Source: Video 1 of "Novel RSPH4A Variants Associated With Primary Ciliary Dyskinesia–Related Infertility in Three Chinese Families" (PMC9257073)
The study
The authors sequence three unrelated Chinese families with variants in RSPH4A, a gene for a radial spoke head component of motile cilia, and examine the patients' nasal cilia and, in one man, sperm.

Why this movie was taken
It is part of the high-speed video analysis of ciliated epithelium from nasal brushings, suspended in Medium 199. From the file order it is probably patient 1, a 22-year-old man with compound heterozygous RSPH4A variants c.2T>C and c.1774_1775del; it could instead be patient 3 (homozygous c.351dupT), as the file has no descriptive caption. Single greyscale panel, no fluorescent marker described; 40x objective, room temperature. Strips were imaged from the side or from above; which view this is, is not stated. Recorded at 500 frames per second and reviewed at 50; the file holds 2000 frames. No clock or scale bar.

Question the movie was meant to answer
Do the cilia move, and with what beating pattern and frequency?

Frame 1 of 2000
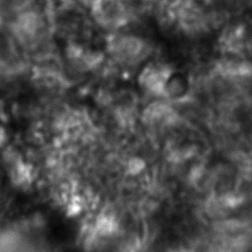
This is a sheet of living nasal epithelium whose multiciliated cells each normally carry a couple of hundred motile cilia to sweep mucus along. Each cilium contains nine microtubule doublets around a central pair. Dynein arms burn ATP to slide the doublets, and radial spokes reaching inward to the central pair help decide which dyneins pull when, turning sliding into a planar forward-and-recovery stroke. RSPH4A helps build the spoke head. In other patients lacking it, the dyneins remain but the central pair is often missing or displaced, and cilia commonly beat stiffly or in a rotary way, though some stay still. The movie asks which applies to these cilia, probably patient 1's.

At this moment the tissue is a crowded strip of cells at several depths, with no clean ciliary fringe in profile, so we are probably looking largely down onto apical surfaces. The finely mottled patch in the close-up may be a ciliated apex, its bright grains being cilia tips or bundles; granular cytoplasm or mucus could look similar. Fine curved streaks beside it may be cilia lying obliquely. The smooth, dark-rimmed sphere is probably a droplet, bubble or shed cell. A still frame shows neither beating nor arrest; that needs the coming frames.

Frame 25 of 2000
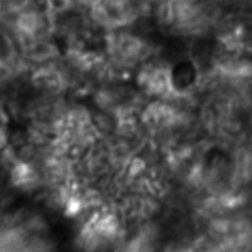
At least some of these cilia are moving, so the patch is not completely arrested. Over the mottled apex, grains give way to short, roughly parallel streaks that then lose some of their order, while neighbouring cell bodies stay in place. The simplest reading is that cilia seen nearly end-on tilt together and show their shafts, as dynein-driven sliding bends them. That strengthens the view that this patch is a ciliated surface seen from above. A small focus shift could add to the effect, but would not easily explain the changing local pattern.

The dark-rimmed sphere shifts steadily by about half its diameter and darkens, so it is loose and probably being pushed or carried by nearby cilia, changing depth as it goes. A dark oval body also becomes distinct beside the patch, perhaps carried into focus.

This probably spans only part of a beat: residual dynein activity is plausible, but planar versus rotary motion, amplitude and frequency remain unresolved.

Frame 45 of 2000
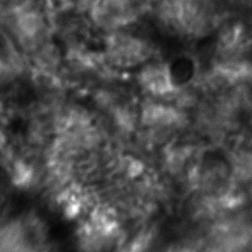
The cilia on the mottled apex are still moving, and they now lean in a different direction. The steep, roughly parallel shafts break up into grains and small loops, as if many cilia pass closer to end-on, and then short streaks reappear lying much flatter across the patch. A bright rounded granule within the patch and the bright cell at its edge barely move, so the epithelium is not simply drifting. Dynein-driven bending is the likeliest cause.

A shaft direction that turns, rather than reversing along one line, would fit a rotary component, as reported in other cilia lacking radial spoke heads. That is only a hint: normal recovery strokes also swing sideways, and different cilia or depths may be in view.

The dark sphere travels only about a quarter of its diameter further and then stops. This could be the far end of a swing driven by the cilia rather than a sign that they push weakly. No repeat of the starting pattern is clear yet, so frequency stays open.

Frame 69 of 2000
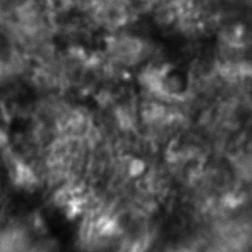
The cilia on this apex swing through a gradual change in direction. Their flat-lying shafts first tilt obliquely, then break into grains as many probably pass nearer to end-on, and finally reappear as steep, nearly parallel streaks. Stepwise turning strengthens the hint of a rotary component, which could arise if missing spoke heads left dynein switching around the axoneme poorly controlled. However, a streak does not show which end is the tip, so a sideways recovery stroke or rocking back remains possible. Steep shafts seen earlier have now returned, but that could mark a half or a full cycle, so it gives no frequency.

Cilia at the patch's lower edge emerge from grains into long curved shafts, then hold a similar direction while the main patch keeps turning. Different areas are therefore out of phase or moving by different amounts; this could be metachrony or poor coordination.

The rounded granule stays put, whereas the loose sphere slides about half its diameter and lightens, probably also changing depth.

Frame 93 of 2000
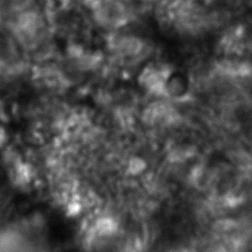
The cilia on this apex pass through the steep phase of their swing and tilt onward. Their nearly parallel shafts sharpen first, lean obliquely and fade, and the patch ends as fine grains, probably because many cilia now point closer to end-on. The bright rounded granule barely moves, so dynein-driven bending remains the best reading, although focus depth could affect how clearly shafts show.

The lower-edge cilia, which had seemed to hold their direction, now also turn: their long curved shafts lean over, shorten and break into grains slightly after the main patch loses its streaks. This weakens the idea that they are stiff or arrested and favours a phase lag between neighbouring areas, though one lag cannot establish an orderly metachronal wave.

The grainy texture resembles the opening state, making a completed cycle possible, but cilia pass end-on more than once per cycle. Planar or rotary motion and frequency stay open. The sphere lingers close to where it began the movie. It has swung out and come back, so it is being rocked rather than carried off, and its present slowness does not show that the push is weak.

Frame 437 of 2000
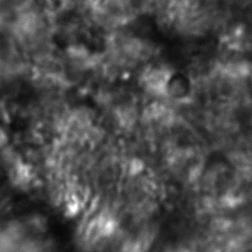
The cilia on this apex are keeping up a regular rhythm several beats later. Their shafts run through the same order as in the opening stretch: grains, steep oblique shafts, loops, nearly flat shafts, then steep again, with the lower-edge cilia returning to their curved tufts. One cycle takes roughly 92 file frames, so dynein switching, though possibly abnormal in form, still resets reliably each beat. Frequency depends on the file's timing: 2 ms per distinct image would give about 22 Hz, surprisingly fast for nasal cilia at room temperature, whereas 2 ms per file frame would give about 5.5 Hz, close to the 4.7 Hz reported for RSPH4A cilia (PMC9915723).

Over this cycle the shafts' movement on the main apex turns through nearly a full circle in one sense instead of reversing along a line. That favours a rotary stroke, though a broad sideways recovery could trace a similar ellipse.

The sphere again shifts and darkens in mid-cycle, then returns almost to its starting place. It is probably tethered or trapped and rocked by cilia, so its lack of net travel does not prove failed mucus transport.

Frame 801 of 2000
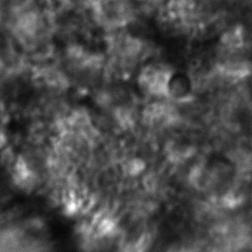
The cilia are sustaining the same beat about four cycles later, with no sign of slowing or a smaller swing. Over the latest cycle, the lower-edge cilia go from oblique tufts to loops and grains, lean across the patch as long arcs, become grainy again, then rise as steep shafts and return to tufts. Cell bodies stay put, so dynein still bends these axonemes and resets each beat on a steady supply of ATP.

A separate mottled patch beyond the dark gap alternates between grains and streaks and also returns to its starting pattern, so the rhythm extends past one cell. Neighbours may be coupled through the fluid, or simply have similar intrinsic rates.

The sphere again shifts about half its diameter, darkens and returns, supporting a tether or trap. Its outward and return movements take similar times, showing no obvious power-recovery asymmetry, but a tether could hide one. On the main apex the shafts' movement again turns through about one full circle in a single sense, so rotary beating is now the better-supported reading.

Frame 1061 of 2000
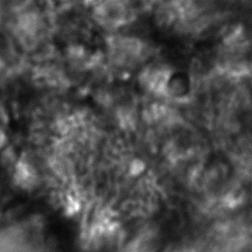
The cilia are still beating at much the same pace about three cycles later, with no sign of tiring, stalling or losing amplitude. The lower-edge cilia again pass from long curved tufts through loops and grains, lean over, and rise back into tufts in about 92 to 96 file frames. The state at the previous note also recurs two beats later, after about 180 file frames. The matches are close but not identical in fine detail, so this looks like repeated beating rather than replayed images. ATP supply and dynein switching are evidently reliable here; if RSPH4A is impaired, the damage may lie more in stroke shape or coordination than in the rhythm.

The sphere moves about half its diameter and back along nearly the same line, darkening at the far point, so it shows no circular motion in the image plane. The main apex does: its shafts' movement turns through about one circle in a single sense over the same beat. A tethered sphere therefore need not copy the cilia's path, and its straight swing does not argue against rotary beating.

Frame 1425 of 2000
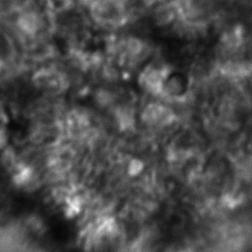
The cilia keep the same beat about four cycles later, with no visible loss of swing or stalling, so ATP supply and dynein switching are still holding up. On the main apex, shafts stand steep, lean and break into grains, then reappear nearly flat and turn through oblique back toward steep. The current frame falls slightly short of the pose one estimated period earlier, so this beat lasts about 94 file frames; timing varies a little. The shafts' movement again makes about one turn in a single sense, as a rotary stroke would.

Cilia beyond the dark gap show short parallel shafts while the main apex is already grainy, roughly a third of a cycle after its steep phase. The two areas therefore have similar rhythms but appear offset in phase, as fluid coupling could produce; a different viewing angle could also explain it.

The tethered or trapped sphere swings out and back in similar times. Its path is now slanted, and the return runs slightly beside the outward path, unlike the straight swing earlier. So narrow a loop does not establish rotary beating, but the change suggests that the push or the tether has shifted.

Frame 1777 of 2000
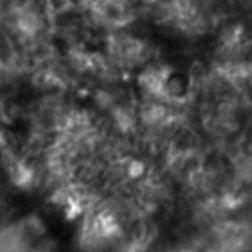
The cilia are still beating about four cycles later, with the same swing and no sign of fatigue. Dynein-driven bending and its beat-by-beat reset therefore appear stable throughout the recording so far. On the main apex, shafts go from oblique to steep and sharp, fade into loops and grains, then reappear nearly flat and turn back to oblique.

The current pose matches that of about 92 file frames earlier, so this apex keeps its pace. A small skip in the images, near frame 1597, makes a count across the past four beats look shorter than the beat itself.

The grainy state fills about a third of the beat. Cilia may spend that time near end-on, though focus could favour one phase. The shafts' movement turns in a single sense through nearly a circle, which continues to favour rotary beating.

Cilia beyond the dark gap again show parallel shafts while the main apex is grainy, but now roughly 0.4 to 0.6 of a beat after its steep phase, later than before. The rhythms are similar, yet the lag is not fixed, so any fluid coupling is too loose to lock the two areas. The sphere still rocks and returns. Sustained motility is clear, but effective transport remains unproven.

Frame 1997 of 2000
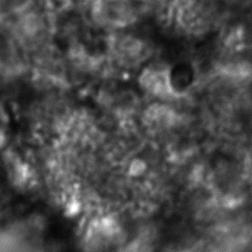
The cilia are still beating to the end of the recording, about two and a half beats later, with no loss of swing, so dynein-driven bending is sustained. On the main apex, the pose in the previous note recurs after about 184 file frames, and the current grainy pose matches that of 92 frames earlier, so its beat still takes about 92 frames. The lower-edge tufts need about 96 or more, so neighbouring cilia do not share exactly one rate.

On the main apex, shafts emerge obliquely from the grains, steepen, lean past upright to the other side, then break up again. They turn in a consistent sense without visibly retracing the path, and their movement turns through nearly a full circle within the beat, which argues against simple rocking along one line. Rotary motion fits best, as reported with other radial spoke head defects; a stroke with an unusually broad sideways recovery is harder to exclude because single tips cannot be followed.

Cilia beyond the dark gap now stand as parallel shafts, about a quarter-beat behind the main apex, a shorter lag than in the previous note. The lag therefore wanders instead of staying locked. These cilia are rhythmic, not arrested; their true frequency and mucus-moving ability remain unresolved.

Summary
The multiciliated cells of this nasal strip keep beating throughout the recording. Normally, ATP-driven dyneins slide the axonemal doublets, and radial spokes with the central pair help time which dyneins pull. Here that machinery resets reliably every beat, even though RSPH4A is presumed defective.

On the main apex, probably seen largely from above, shafts turn from grains (frame 1) through oblique and flat poses to steep (frame 69), then return to grains by about frame 93. The same sequence is still running at frames 437, 801, 1061, 1425, 1777 and 1997, with no visible fatigue. Within each beat the shafts' movement turns through about one full circle in the same sense. Neighbouring areas beat at similar but not identical rates: the main apex repeats about every 91–92 file frames, while the lower-edge cilia take about 93 early and 95 or more late, falling steadily behind. Cilia across the dark gap follow the main apex by a lag that wanders between about a quarter and 0.6 of a beat.

The kymograph crosses the edge of the tethered or trapped sphere, so it records the sphere's rocking, an indirect readout of beating: about 22 cycles of roughly 88–93 file frames.

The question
The movie answers this largely. It shows clearly that the cilia move: compare frames 1 and 69, then the recurring poses through 1997. Beating is regular, not arrested.

The pattern is most likely rotary. On the main apex the shafts' movement has a one-sense turning part about three to fourteen times larger than the opposite part, where straight rocking would make them equal. Counterclockwise as displayed, it holds from the first cycle to the last. Circular beating is known from other patients with RSPH1, RSPH4A or RSPH9 defects, and trachea cilia of mice lacking Rsph4a rotate whereas normal ones beat in a plane (PMC7147805). A planar stroke with a very broad sideways recovery is not fully excluded, because individual tips cannot be followed.

Frequency is about one beat per 90 file frames, but the conversion is uncertain. If the roughly 500 distinct images are 2 ms apart, that is about 22 Hz; the two companion movies would then reach about 43 and 31 Hz, far above the roughly 12 Hz of healthy nasal cilia at room temperature (PMC8305583). If each file frame is 2 ms, this movie gives about 5.5 Hz, near the 4.7 Hz reported for RSPH4A cilia (PMC9915723). The slower value is more believable, but only the original timing can settle it. Without a control or confirmed patient identity, the movie cannot attribute any feature to RSPH4A.

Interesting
1. Ciliated areas are not locked together. The lower-edge cilia slip behind the main apex by roughly half to one beat over about 21 beats, and the cilia across the gap change their lag. Fluid coupling is therefore weak here, perhaps because rotary strokes push neighbours less consistently, or because the strip is damaged or cells differ in intrinsic rate. I am fairly sure of the slip, unsure of its cause. Phase maps across strips, repeated in more viscous medium and in control tissue, would test this.

2. The sphere's rocking changes form slowly. Its swing is about 0.6 of its diameter and visibly looped in the first 300 frames, narrows to a nearly straight swing of about half a diameter from roughly frames 400–1250, then becomes slanted again, though its far point never recovers its early reach. An elastic mucus tether or a slowly shifting flow could do this. I am confident of the change, less of the cause. Tracking it in three dimensions, with and without a mucolytic, would help.

3. The rocking interval lengthens to about 92–93 file frames near frames 1000–1300 and is nearer 89–90 on either side. The cilia near the sphere on the right slow with it, while the main apex stays at about 91–92, so this is probably a real local change in beat rate. Separately, all areas jump together near frames 273 and 1597, so a few images are missing there. Original timestamped recordings from patients and controls, tracking individual cilia, would settle it.

